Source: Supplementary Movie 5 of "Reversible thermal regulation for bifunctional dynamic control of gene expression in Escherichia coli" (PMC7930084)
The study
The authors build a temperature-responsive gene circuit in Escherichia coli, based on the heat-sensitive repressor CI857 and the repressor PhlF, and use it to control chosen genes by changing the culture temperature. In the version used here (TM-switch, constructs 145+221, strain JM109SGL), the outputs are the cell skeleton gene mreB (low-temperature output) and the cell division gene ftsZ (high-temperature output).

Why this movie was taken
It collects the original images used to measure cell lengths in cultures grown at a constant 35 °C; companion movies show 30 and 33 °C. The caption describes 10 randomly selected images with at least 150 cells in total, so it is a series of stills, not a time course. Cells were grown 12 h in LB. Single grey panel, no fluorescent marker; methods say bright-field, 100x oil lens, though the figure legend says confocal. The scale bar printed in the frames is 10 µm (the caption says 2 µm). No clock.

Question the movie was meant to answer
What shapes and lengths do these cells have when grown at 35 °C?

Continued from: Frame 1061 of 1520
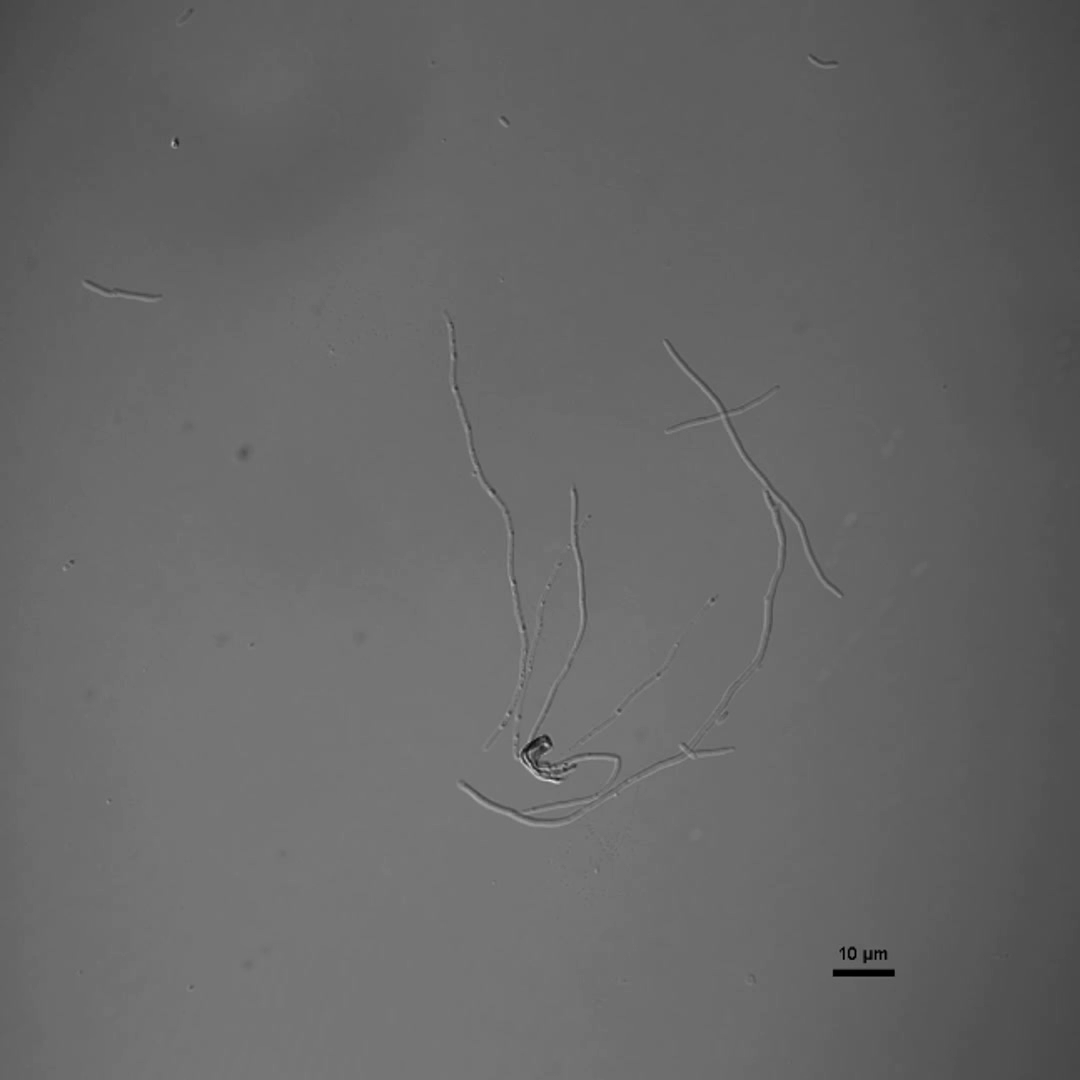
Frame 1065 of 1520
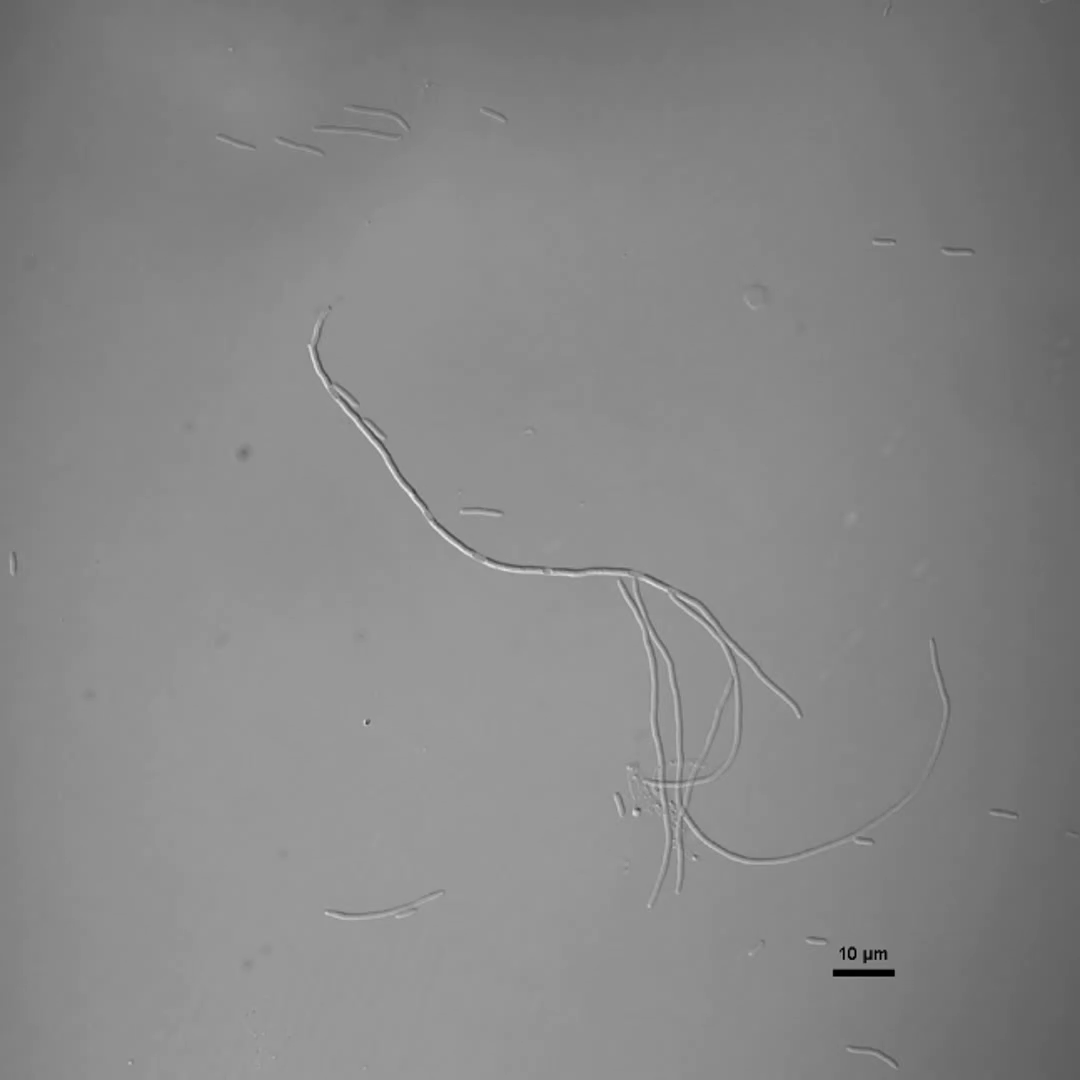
These are different cells from the same 35 °C culture, the eighth field, and division works regularly in many while others keep elongating. About a dozen rods measure 3–9 µm and others about 12, 14 and 20 µm, so the intermediates again favour a graded delay. The longest structure runs about 110 µm, two filaments side by side each reach 50–55 µm, and a smooth curved one extends about 67 µm beyond the tangle.

The longest structure may be a chain. Short pale gaps interrupt its body, several of them roughly 7–14 µm apart, matching the lengths of some separate cells. Unlike the dark granules, these gaps could be cytoplasm pulled back from septa, implying that FtsZ-driven division had progressed but daughters stayed attached. Local cytoplasm loss, or filaments crossing where others join it, could look similar. Rods lying against its other end may simply have stuck there.

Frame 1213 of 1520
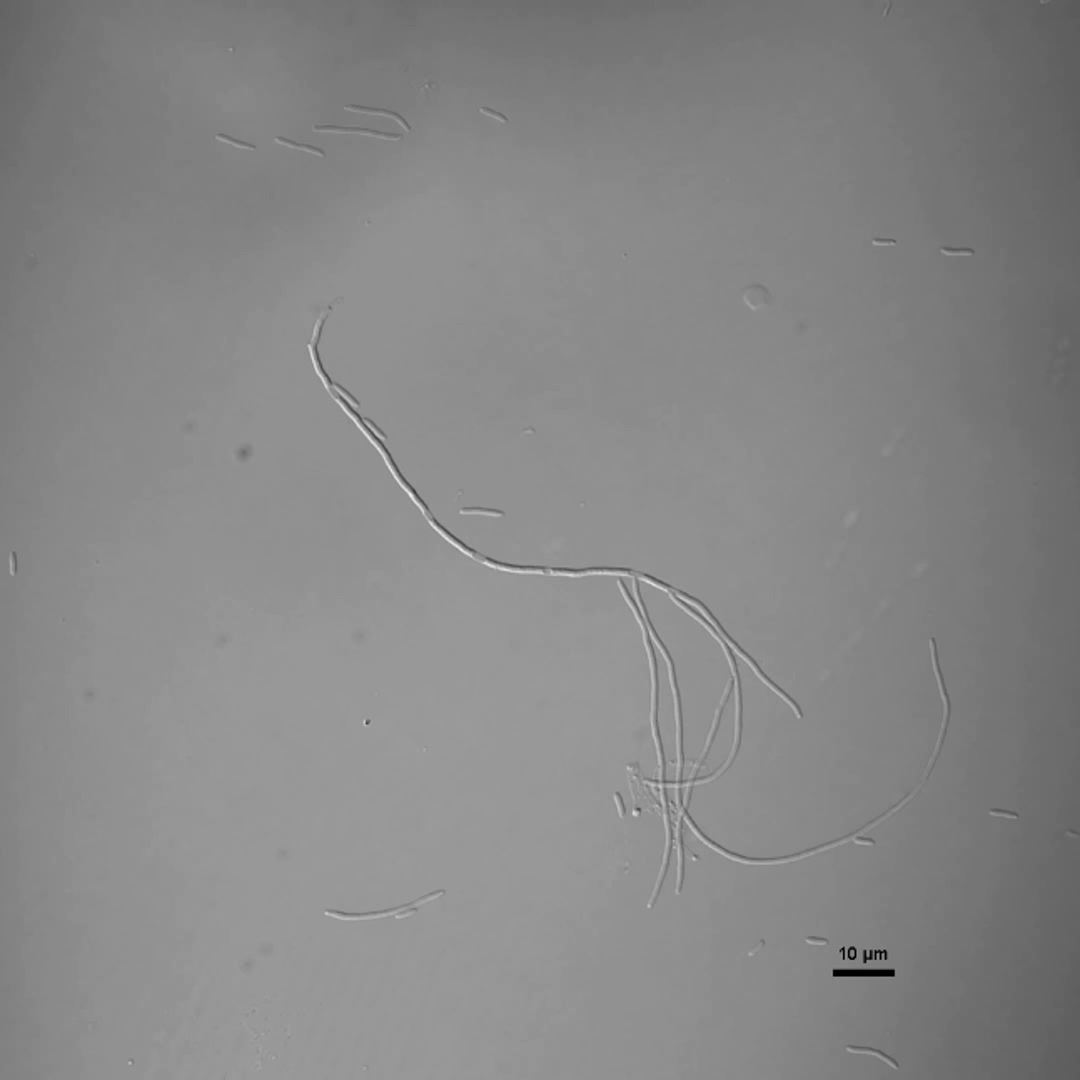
No cell grew, divided or emptied here. This is still the eighth photograph, with every rod, filament and pale gap in place.

The filaments do show that paleness alone is weak evidence of cytoplasm loss. The contrast looks like shaded relief, so a full cell fades when it lies along the shading direction: the smooth curved filament dims to about a quarter of its contrast through its rising arc and regains it as it turns, at unchanged width. Only tracks fainter than intact cells lying the same way, including many granule rows, remain good candidates for dead cells.

The pale gaps in the longest structure are different, because they interrupt the body without a change of direction. Septa or local cytoplasm loss remain likelier there. Its far end also kinks about 6–7 µm from the tip, roughly one short rod's length, and the curved filament kinks about 11 µm from its end. Both could be daughters still attached after septation near a pole, but a simple bend would look the same.

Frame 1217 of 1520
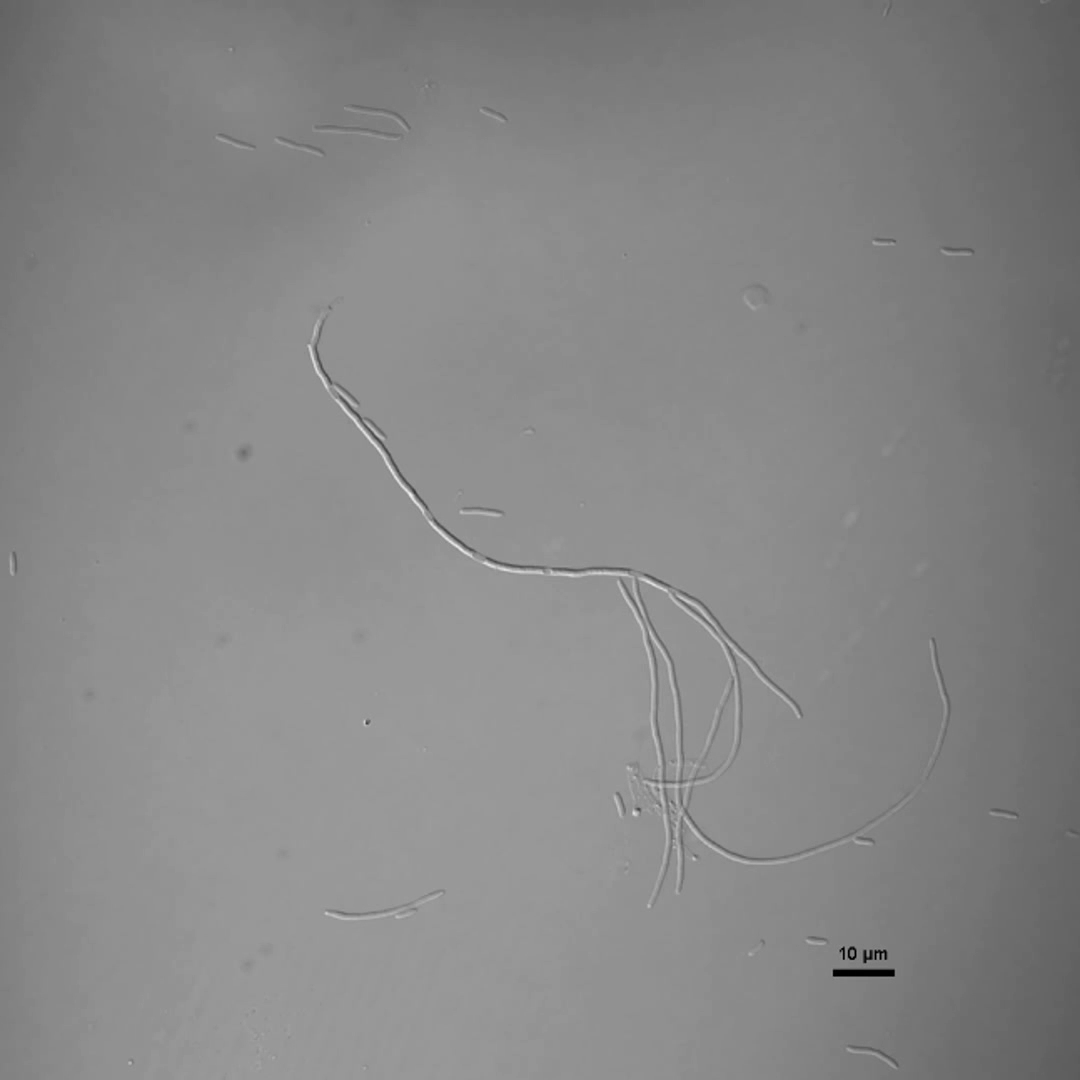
No cell grew, divided or emptied here. This is still the eighth photograph, with every cell in place, so it gives no rates.

The far end of the longest structure does strengthen the case for a chain. At the kink, the solid cell stops in what looks like a blunt end projecting slightly past the joint, and the next 6–7 µm segment starts beside it rather than continuing its wall. That is more like a finished pole than a bend, so FtsZ-driven septation was probably completed there. The outer segment is uneven and trails into a broken tail with a dark granule. Shading could explain its paleness but not the fragmentation, so this end cell has probably lost contents while its neighbour, sealed by its own pole, stayed full. Two cells in chance contact would look similar.

The two attached rods are each about 5 µm long, and one starts beside a pale gap. They could be released daughters that slid alongside, or cells that simply stuck there.

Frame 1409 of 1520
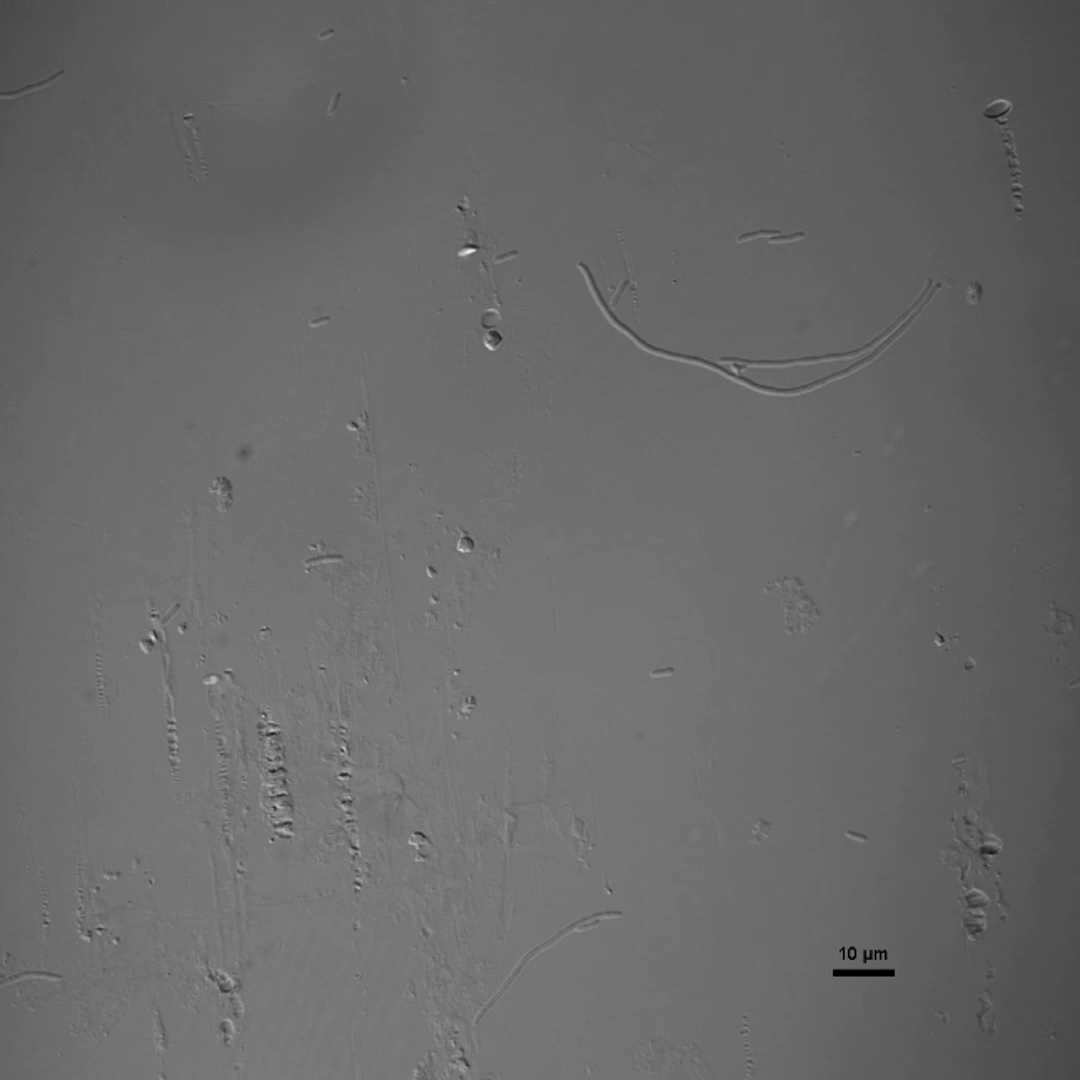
These last two fields, the ninth and tenth, show the same culture with division again completing in some cells and lagging in others. In the ninth, separate rods measure about 4, 7 and 10 µm, two crossing cells about 23–24 µm, and one filament reaches about 31 µm with shorter rods lying against both its ends, as if daughters had been released there or had stuck. In the tenth, many rods are only 3–7 µm, yet one smooth filament reaches roughly 70 µm and a companion about 38 µm. At a fixed 35 °C this fits graded division delay, probably from uneven circuit output, though stress remains possible.

Two rods of about 6–7 µm overlap slightly at their ends. They could be sisters that slid alongside after septation, as E. coli often does, or a chance contact.

The ladder-like granule rows here are straight and parallel, and one is several cell widths across, amid smears in the same direction, so they look more like slide residue than cells. They differ from the curved, rod-wide granule rows of earlier fields, several of which meet or continue from filaments, so those remain candidates for lysed cells.

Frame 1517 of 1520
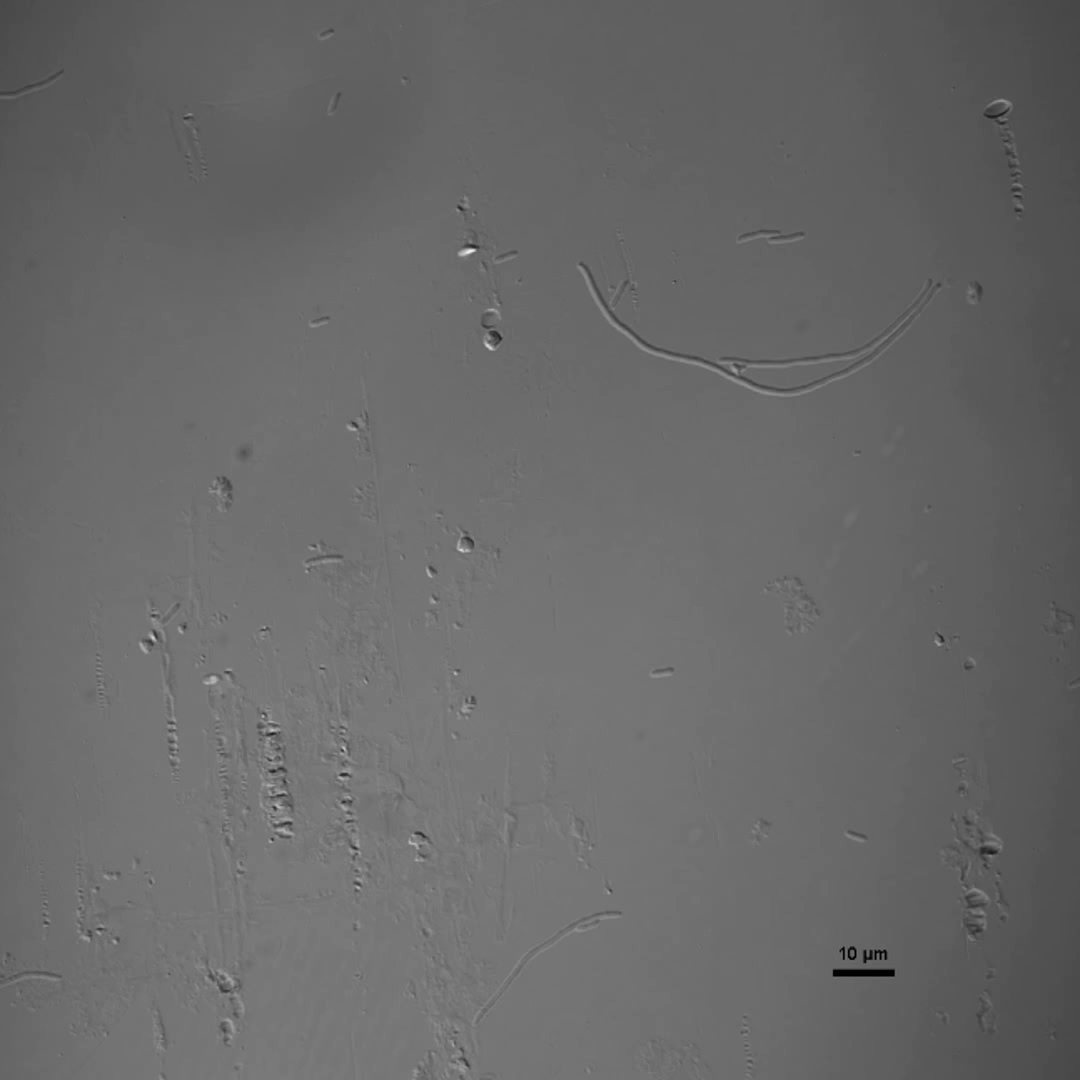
No cell grew, divided or emptied here. This is still the tenth photograph, with every rod and filament in place, so the movie ends without any information on rates.

The roughly 30 µm filament near the bottom may show division near a pole. At its upper end, a segment of about 7–8 µm lies partly alongside the main body instead of continuing it, as if a short daughter had separated and slid back along its sister. Two cells in chance contact would look similar.

Across the ten fields, the 35 °C culture keeps a rod-like width while length ranges from about 3 µm to many tens of µm, so separation varies far more than wall shape. The companion stills put this in order: at 30 °C most cells are rounded and about 3 µm or less, at 33 °C most are rods of about 3 µm with a few long ones, and filaments become common at 35 °C. The high-temperature output, ftsZ, could cause this if FtsZ rises beyond the range that promotes division, since large excess gives filaments in other work (PMC9628754); residual mreB output could also delay division. Telling them apart would need protein levels in single cells.

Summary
E. coli holds its rod shape by matching elongation, which MreB guides along the side walls, to division, which starts with a midcell FtsZ ring. The circuit is designed to shift output from mreB toward ftsZ as heat inactivates CI857. The movie shows where a 35 °C culture settled after 12 h, as ten photographs of about 152 frames each. Nothing grew, divided or lysed, so differences are between cells.

Division lagged to very different extents. In field 1 (frames 1–149), 4–6 µm rods lie near cells of 8–21 µm and filaments of about 60 and 90 µm. Field 3 (frame 453) holds intermediates of 6–19 µm, and field 5 (609–761) has filaments traced to about 100 µm. Short rods are numerous in field 6 (frame 905), field 8 (1065–1217) and field 10 (frame 1517), yet filaments persist. Width stayed rod-like throughout, so side-wall synthesis was probably adequate while cell separation was not. Uneven circuit output could explain this spread, but stress remains possible.

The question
Cells grown at 35 °C are rods and flexible, fibre-like filaments, from about 3 µm to at least 50–70 µm, with structures up to about 110 µm; I saw no clearly round cells. Frames 453, 757 and 1065 show the range best, and frame 1517 shows short rods beside a 70 µm filament. The companion stills show mostly rounded cells of about 3 µm or less at 30 °C and mostly rods of about 3 µm at 33 °C. Outlines longer than 10 µm make up roughly 1% and 4% there, against about a quarter here, though debris makes these figures approximate. In the companion time lapse, cells moved from 33 to 35 °C first divided and then grew into long, smooth filaments within 8 h. Filaments are thus the main change on warming, even though many short rods remain. A reliable average cannot be given: tangles hide cell ends, some long structures may be chains, and damaged cells may go uncounted. Lengths assume the printed 10 µm bar; the caption's 2 µm would make cells implausibly thin. Without protein measurements or an empty-circuit control, these images cannot show which output caused the lengths.

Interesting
1. Some long structures may be chains of attached daughters. The longest in frame 1065 has pale gaps, several 7–14 µm apart, and a pole-like joint near its end. Septation may have finished without separation. In the companion time lapse, a filament that looked continuous later resolved into pieces lying end to end, while another kept growing unbroken, so both kinds can form. Confidence is moderate for the end joint and low for the gaps. Membrane dye, FtsZ-GFP and photobleaching of cytoplasmic GFP would test continuity.

2. The shapes do not follow simply from the intended outputs. Round cells at 30 °C, where mreB should be high, resemble cells that lack MreB function, and filaments at 35 °C, where ftsZ should be high, are not what mild FtsZ excess gives. In other work a 2- to 7-fold FtsZ excess adds divisions, while more causes filaments (PMC9628754), so overshoot is one explanation; residual MreB is another, and plasmid loss could restore normal rods. Single-cell MreB and FtsZ levels, plasmid counts and an empty-circuit control would separate these.

3. Spotted filaments may be dying or carrying inclusions, while smooth neighbours look intact (frame 757). Several curved granule rows and one pale rod outline (frame 905) are fainter than intact cells lying the same way, so they have probably lost contents; the straight ladders in frame 1517 look like slide residue. Confidence is moderate that some cells are empty and low that spots come first. Propidium iodide, an inclusion-body reporter and live imaging in a microfluidic chamber would show whether contents condense before cells empty.

